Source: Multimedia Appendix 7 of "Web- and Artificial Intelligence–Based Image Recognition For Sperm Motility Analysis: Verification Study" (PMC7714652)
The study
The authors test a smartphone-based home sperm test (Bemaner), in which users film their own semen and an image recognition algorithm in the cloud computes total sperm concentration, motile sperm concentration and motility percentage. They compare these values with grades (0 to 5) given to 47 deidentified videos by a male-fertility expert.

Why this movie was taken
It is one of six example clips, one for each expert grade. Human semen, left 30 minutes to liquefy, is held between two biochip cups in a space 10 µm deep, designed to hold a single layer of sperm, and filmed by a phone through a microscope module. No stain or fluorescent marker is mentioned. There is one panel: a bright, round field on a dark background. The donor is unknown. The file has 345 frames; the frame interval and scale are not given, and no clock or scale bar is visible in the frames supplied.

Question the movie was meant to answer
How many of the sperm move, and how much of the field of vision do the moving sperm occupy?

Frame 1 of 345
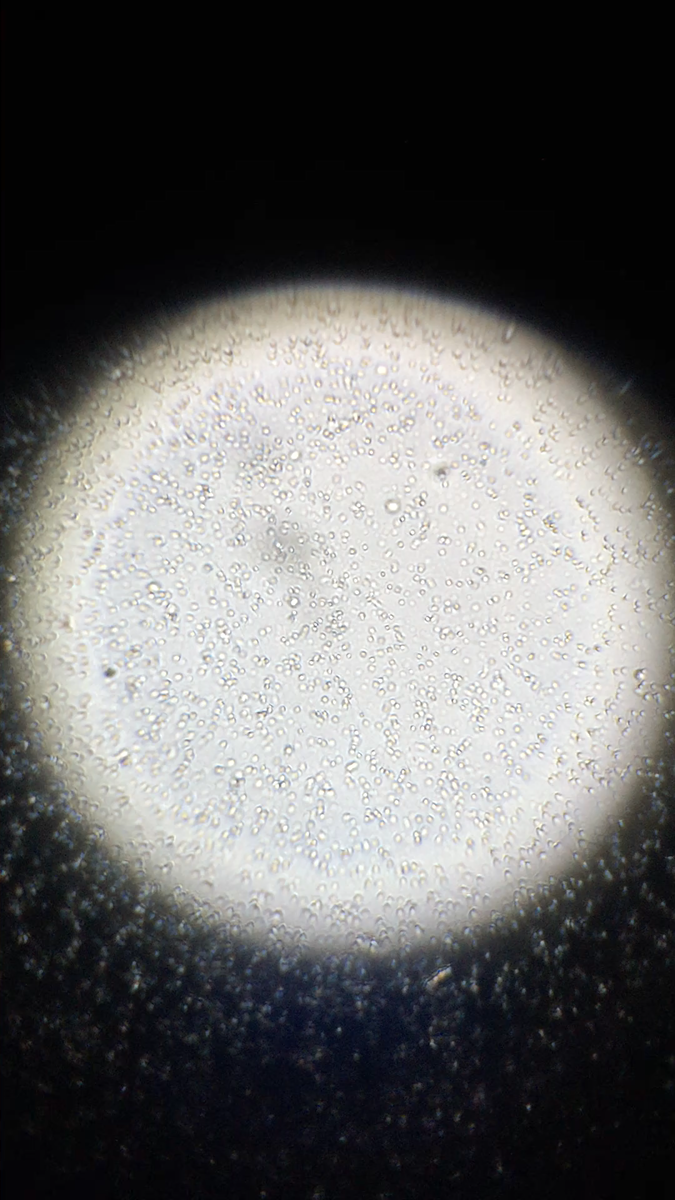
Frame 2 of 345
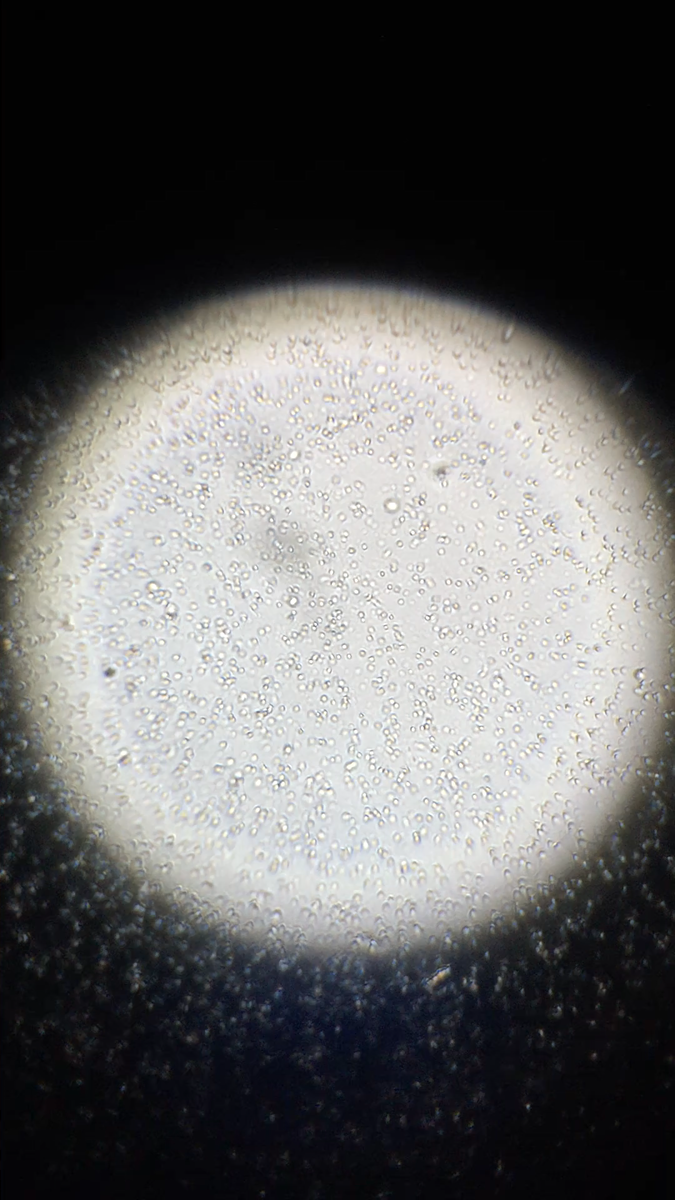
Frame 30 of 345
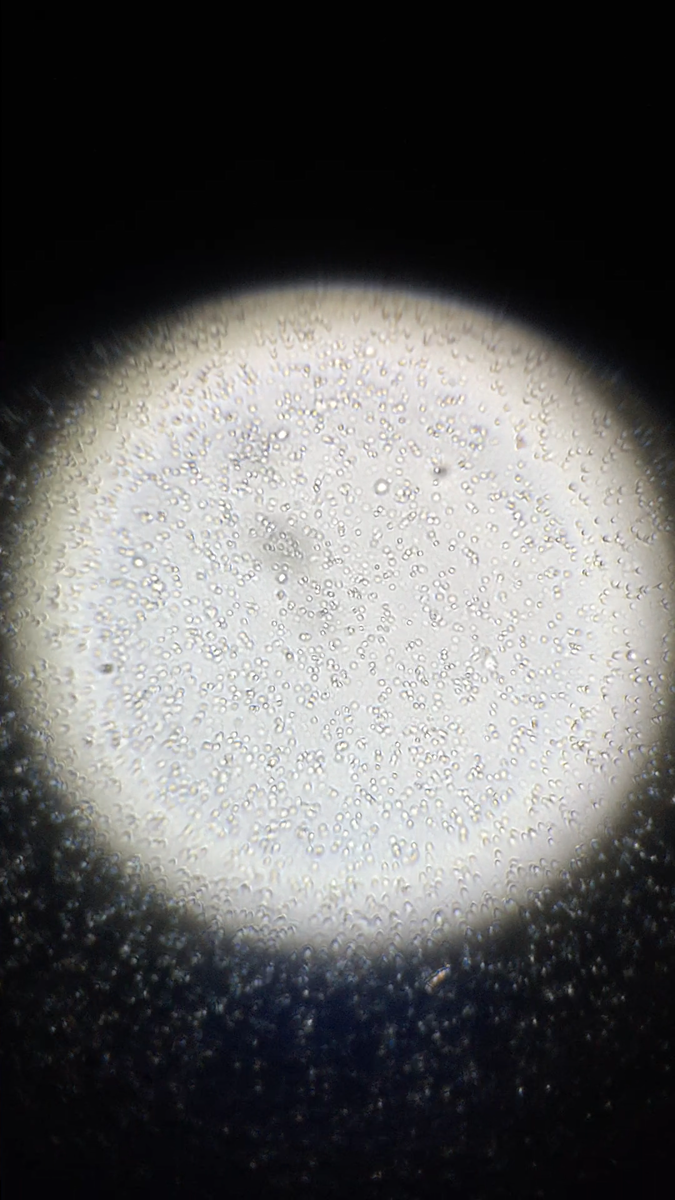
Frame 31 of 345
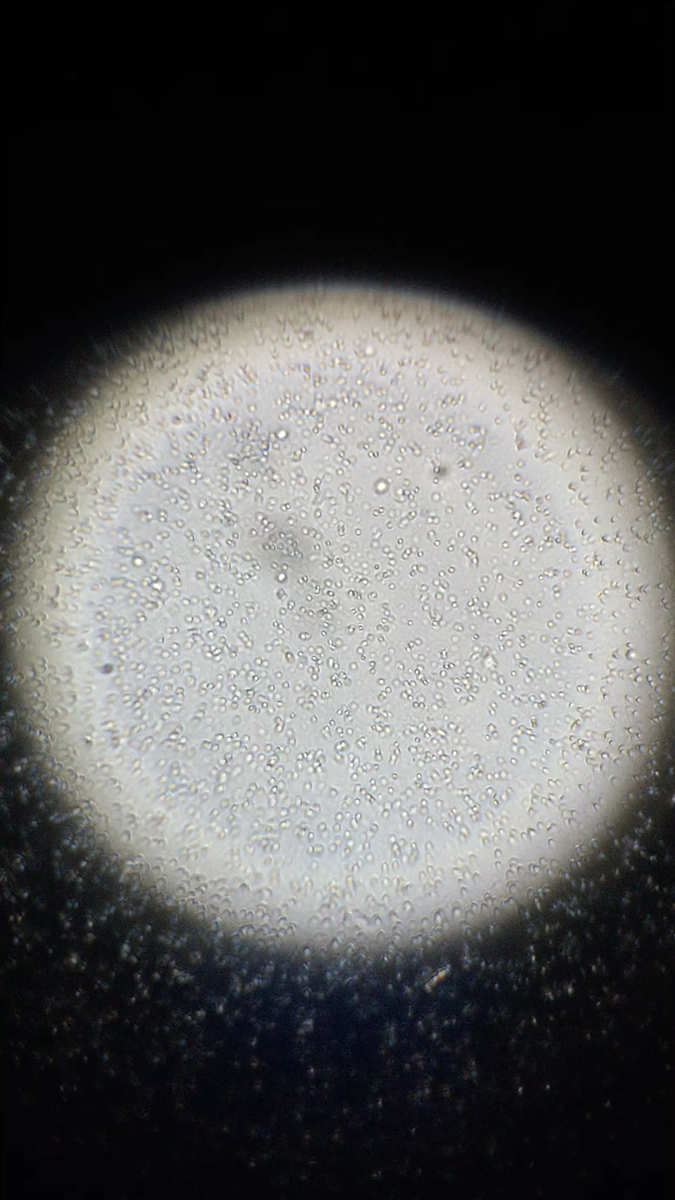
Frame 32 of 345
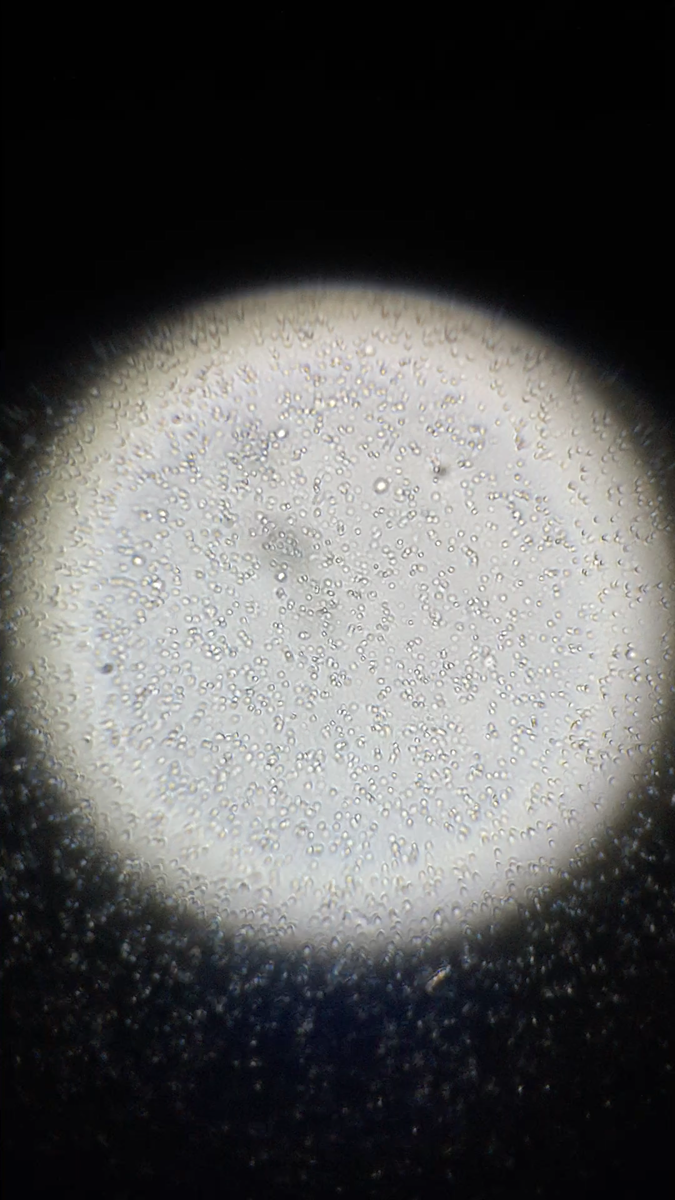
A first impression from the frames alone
Collective drift could inflate the motile count in a clip that is probably the top-grade example. Seen: round bodies that cannot swim travel the same way throughout, roughly 33 head lengths in all by the notes, and most heads go with them. Only about one in twenty trackable heads is clearly independent, a lower bound, and about half of the sharp heads stay where the flow predicts after 20 frames. Inference: the clip is probably the grade 5 example, since there is one clip per grade, but the background does not state its grade. An observer or algorithm that reads any displacement as motility would count carried, possibly dead, sperm. This separates 'how much of the field moves' from 'how many cells swim'.

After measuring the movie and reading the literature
Current carries most trackable sperm in top-grade clip
In the clip published as the best example of moving sperm, nearly every head that can be followed shifts across the picture, but mostly because the liquid is flowing; how many sperm really swim, and whether the score was inflated, cannot be settled from this clip.

What cannot be tested comes first: the algorithm is not available, the paper's value for this video is not labelled, and there are no killed-sperm or no-flow recordings. Inflation of the score is therefore an inference.

What is seen is that the authors' grade 5 example is dominated by a current. The fitted field moves up and left at about 0.7 pixels per frame over frames 63-247, slowing gently and varying smoothly in space. Overlaid frames show dense, smooth, parallel streaks crossed by fewer beaded trails. Of 1,242 sharp heads, 56% are recognisable at the flow-predicted place after 10 frames and 41% after 20, against 1% at shifted places and 3% and 2% at their original place. By eye, about 42 of 60 heads were carried, 8 independent, 10 unclear (unblinded).

Among heads that could be followed for 10 frames, 93% move faster than 0.3 pixels per frame in the raw picture; after subtraction 16% do, or 1,224 of 6,168 non-overlapping windows. Strict independence gives 1.6-9.5%. The near-still grade 3 clip gives 39% before and after, so swimmers are detectable.

Several results limit this. Only 53% of detections were followed; allowing for the rest, independent movers lie anywhere between 8% and 55%. A gentler cut of 0.1 pixels per frame leaves 54% as movers. Patch persistence at 20 frames is no higher than in the swimmer-rich grade 3 clip (0.41 and 0.44), so I do not claim fewer swimmers than in grade 3. Cells beating weakly in place would look carried, and would still be motile; none is shown to be dead.

Was the score inflated? Figure 3 puts grade 5 at about 79-93%, close to the 81-93% from raw displacement and above my 55% ceiling. But raw displacement fails to reproduce the paper's range for grade 4 (7-23% against 37-96%) and grade 1 (13% against zero), so the algorithm is not a plain displacement counter. I hold some inflation at 55%. Clear drift appears in one other clip, grade 4.

Fast residual motion is mostly against the current (84-91%). Slow wall layers, stuck heads and the known upstream turning of human sperm all predict this and I could not separate them.

That drift spoils motility counts is established laboratory knowledge. What is new is this case only. Running the algorithm on raw and stabilised video, and filming killed sperm in the same chamber, would decide.

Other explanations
1) Most heads swim one way. Against: smooth streaks, unchanged appearance in the moving frame, 42 of 60 carried by eye, and less wobble in carried tracks (median 0.22 px, n=258) than in fast residual ones (0.51 px, n=46). Probability 0.02.
2) Chip or camera slip, not flow. Against: speed varies 0.49-0.87 across the field, and some heads stay near-stationary: 1.4% below 0.1 px/frame. It would inflate displacement equally. Probability 0.03.
3) Drift is real but the grade is fair: expert or algorithm discounts it and swimmers are under-followed by me. For: dense field, many beaded trails, 47% unfollowed, and patch persistence no higher than in the swimmer-rich grade 3 clip (0.41 against 0.44 at 20 frames). Against: about 56% of sharp heads are carried at 10 frames, leaving at most about 44% swimmers among them unless weakly beating cells are counted. Probability 0.45.
4) Wall-slowed fluid and stuck heads mimic independent motion. Contributes: 84% of 0.5-1 and 91% of 1-3 px/frame residuals point against the flow, and 23-36% of fast residuals are nearly still in the raw picture. So 16-20% may overstate swimming among followed heads. Not separated from upstream swimming.

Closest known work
PMC7714652 (source, opened): same clip and grade; no drift reported. PMC4031982 (opened in passages) is the nearest opened for the physics: human and bull sperm turn upstream in shear and are carried downstream when shear is too high; it does not deal with semen grading. PMC10484948 (opened in passages): network fed with optical flow over 30 frames, the passages found for drift, passive and flow describe no drift correction; it does not show an error. PMC4804285, PMC10167330, PMC9202868, PMC10319407, PMC13257192: listings only. From memory, untested: semen manuals tell operators to wait until drift stops, and CASA packages offer drift correction; I opened no paper that shows this. What is left as new is only the case: the published grade 5 example of this home test is flow-dominated.

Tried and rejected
Rejected: a motility percentage for the clip (half of detections unfollowed; strict share moves 1.6-9.5% with detector setting); calling against-flow residuals rheotaxis (slow layers and stuck heads give the same sign); ranking grade 5 below grade 3 in swimmers (overlapping bounds, similar persistence). Patch matching does not discriminate in the grade 4 clip at 10 frames (0.93 with and without flow, n=232) because its drift is within the search window; at 20 frames 0.91 against 0.79. Grade 3 movers depend on detector: 0.37-0.39 with dark-centre detection, 0.22 with bright-centre detection. One run gave no output and was repeated on frames 101-170. No scale or frame rate, so no physical speeds.

